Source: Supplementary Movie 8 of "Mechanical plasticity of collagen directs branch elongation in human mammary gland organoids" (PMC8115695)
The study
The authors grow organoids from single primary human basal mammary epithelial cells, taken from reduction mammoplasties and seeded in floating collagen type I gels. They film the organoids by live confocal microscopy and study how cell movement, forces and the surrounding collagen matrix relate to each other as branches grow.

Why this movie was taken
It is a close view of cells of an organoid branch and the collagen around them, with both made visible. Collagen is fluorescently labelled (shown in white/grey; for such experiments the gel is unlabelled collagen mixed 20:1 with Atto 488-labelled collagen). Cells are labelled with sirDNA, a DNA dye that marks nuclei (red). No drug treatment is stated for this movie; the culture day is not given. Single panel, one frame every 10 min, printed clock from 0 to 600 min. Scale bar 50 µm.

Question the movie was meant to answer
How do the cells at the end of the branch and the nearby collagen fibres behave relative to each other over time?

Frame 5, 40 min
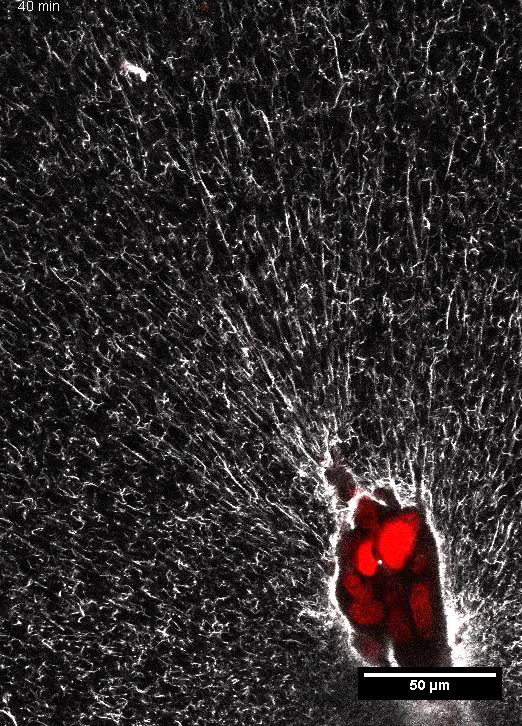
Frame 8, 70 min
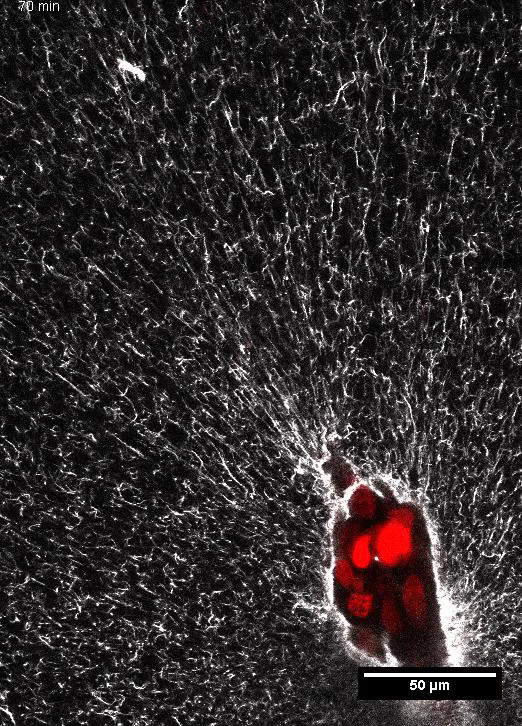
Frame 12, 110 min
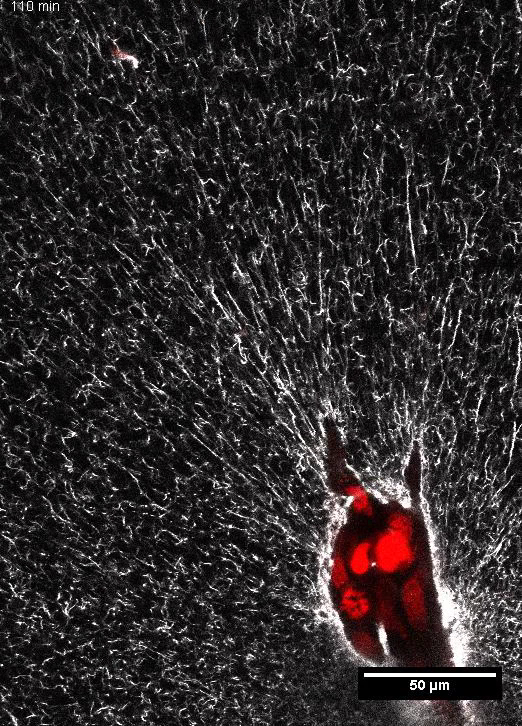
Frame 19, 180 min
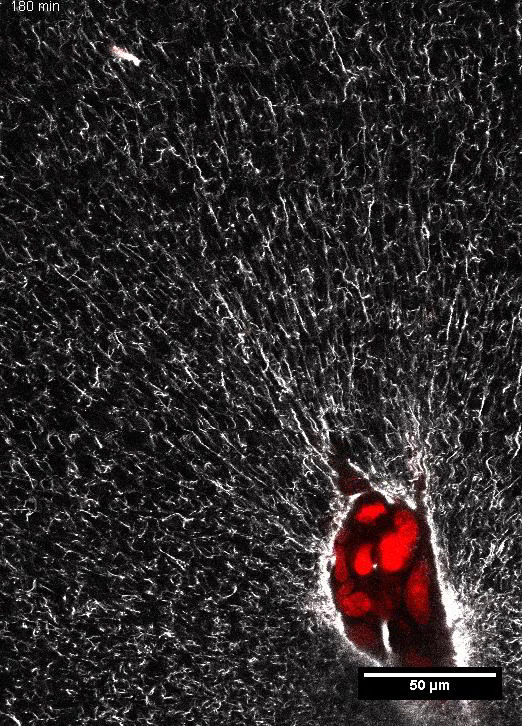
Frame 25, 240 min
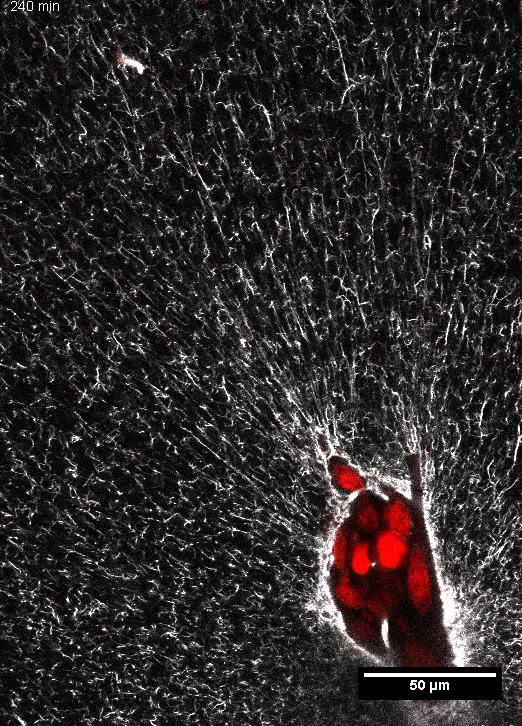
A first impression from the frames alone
Flank nuclei stream forward past a nearly stationary bright core. An elongated nucleus against the far flank starts well behind the bright pair. It appears to advance steadily until it lies beside and slightly ahead of them by about 450-460 min, roughly 30 µm forward by eye. The bright pair shifts only a few µm net. A near-flank nucleus also moves forward, perhaps 20-25 µm, and ends just behind the leader. The notes describe the body as creeping or stalled, but this holds for the core and not for the outer cells. Collective back-and-forth movement is known in these branches. A forward shear of the outer layer over a static core is a more specific pattern: the cells touching collagen may crawl along the sheath while inner cells do not. The bright, static inner cells and dimmer, mobile outer cells might also differ in lineage state (guess).

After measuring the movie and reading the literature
Side nuclei pass two stalled bright nuclei
In one breast-organoid branch, two of three tracked side nuclei move forward past two very bright nuclei that hardly move, but one movie in one plane cannot show whether a whole outer layer slides over a still core or cells simply pass two stuck cells.

The deciding tests cannot be run here. A sliding outer layer needs 3D tracks against distance from the sheath; a dying core needs a death dye; a lineage difference needs markers. This is one branch in one optical plane with about ten nuclei.

What is seen is a real difference in motion. In frames 8-47, three flank nuclei advanced 25.2, 23.8 and 12.0 µm, while three inner nuclei advanced 6.0, 3.4 and 2.7 µm, the last two being the bright pair. Two of the three flank nuclei overtook the pair; the third stayed behind and later slipped back. The near-wall leader has a possible identity swap near frames 17-19. Gel drift is small, and the collagen wall moved only 6-7 µm over the movie.

These counts favour the first reader's picture, but other measurements do not. In frames 4-17 a mid-branch nucleus moved 9.0 µm, at least as far as four flank nuclei (6.0-7.6 µm), while the pair moved slightly back. That nucleus is dim and may sit near the upper or lower wall, so it is not a clean counterexample. A second mid-branch nucleus was slow late on (1.8 µm, frames 44-61). Dense flow found no edge excess in Movie 8, or in Movie 11, but it lost about half of the fastest tracks and cannot decide.

The pair is a poor stand-in for a normal core. It is saturated and smooth and does not divide, while at least three neighbours do, including the far-flank traveller. Movie 11 appears to show the same organoid later. There the pair stays put and then breaks up, its bright area falling from 328 to 21 µm² between frames 65 and 97. I infer failing or trapped cells; dimming or focus loss may contribute, and the identity of the organoid rests on a visual match.

The source paper reports axial cohorts, uncoordinated phases and leader exchange, and Fig. 2d shows opposite motion on two sides of a branch. The nearest paper, from the same laboratory, quantifies oscillation but averages across the width. Mouse tips leave lagging cells behind as they advance. I did not view Figs 1 and 3 or the supplementary figure images.

Verdict: flank nuclei passing a stalled pair is shown in this branch. Whether a layer slides over a core cannot be told, and passage past two failing cells is the more likely account, at about 55% against 25%.

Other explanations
1. Outer layer sliding forward over a slower core by crawling on the sheath (about 25%). For: 3 of 3 flank against 3 of 3 inner nuclei in f8-47; M slow, F2 faster. Against: C as fast as the flanks; L2 at the wall reverses; dense flow shows no edge excess in Movie 8 or 11 (insensitive). Crawling and integrin dependence untested.
2. Opposite or uncoordinated cohorts with the pair stalled by chance (about 15%). For: source Fig. 2d-f, PMC10903482. Against: the stall lasts 10 h here, against a reported correlation time of about 2 h.
3. Different nuclei entering the plane in turn (about 5%). For: L1 step, F/F2 overlap. Against: F followed frame to frame, step s.d. 0.75 µm.
4. Bright core and dim edge differ in lineage: untested, no markers. Flank nuclei also brighten around mitosis, so brightness is a poor guide.

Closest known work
PMC10903482 (opened in part), nearest: same laboratory and organoids; back-and-forth axial migration in clusters, mean 0.14 µm/min, correlation time about 2 h. Same: axial, uneven motion; F at 4.2 µm/h (0.07 µm/min) is within ordinary speed. Differs: kymographs are averaged across the branch width, so edge and core are not compared. Left as new: one example of flank nuclei outrunning a stalled inner pair for 10 h.
PMC10300433 (opened in passages): mouse embryonic tips, differential motility leaves lagging cells behind; the gradient reported there is along the branch; radial speed not found in the passages read.
PMC8115695 (source, opened): cohorts and tip exchange.
PMC3689819 (abstract only): states that acinar lumen formation needs apoptotic clearance of inner cells; a possible parallel.
PMC4582177 (abstract only): culture system.

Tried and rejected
Gel or stage drift: rejected, since flank and pair differ within the same frames. Cage carrying the flanks: wall moves 6-7 µm over the whole movie, against 24-25 µm in f8-47 for F and L1. Dense flow as deciding test: rejected after it lost 40-54% of the known motion of F and L1, although it recovered an injected 3 px shift. Template match as proof that Movies 8 and 11 show one organoid: not discriminating. Pair intensity: saturated, so only the late collapse of area is used.

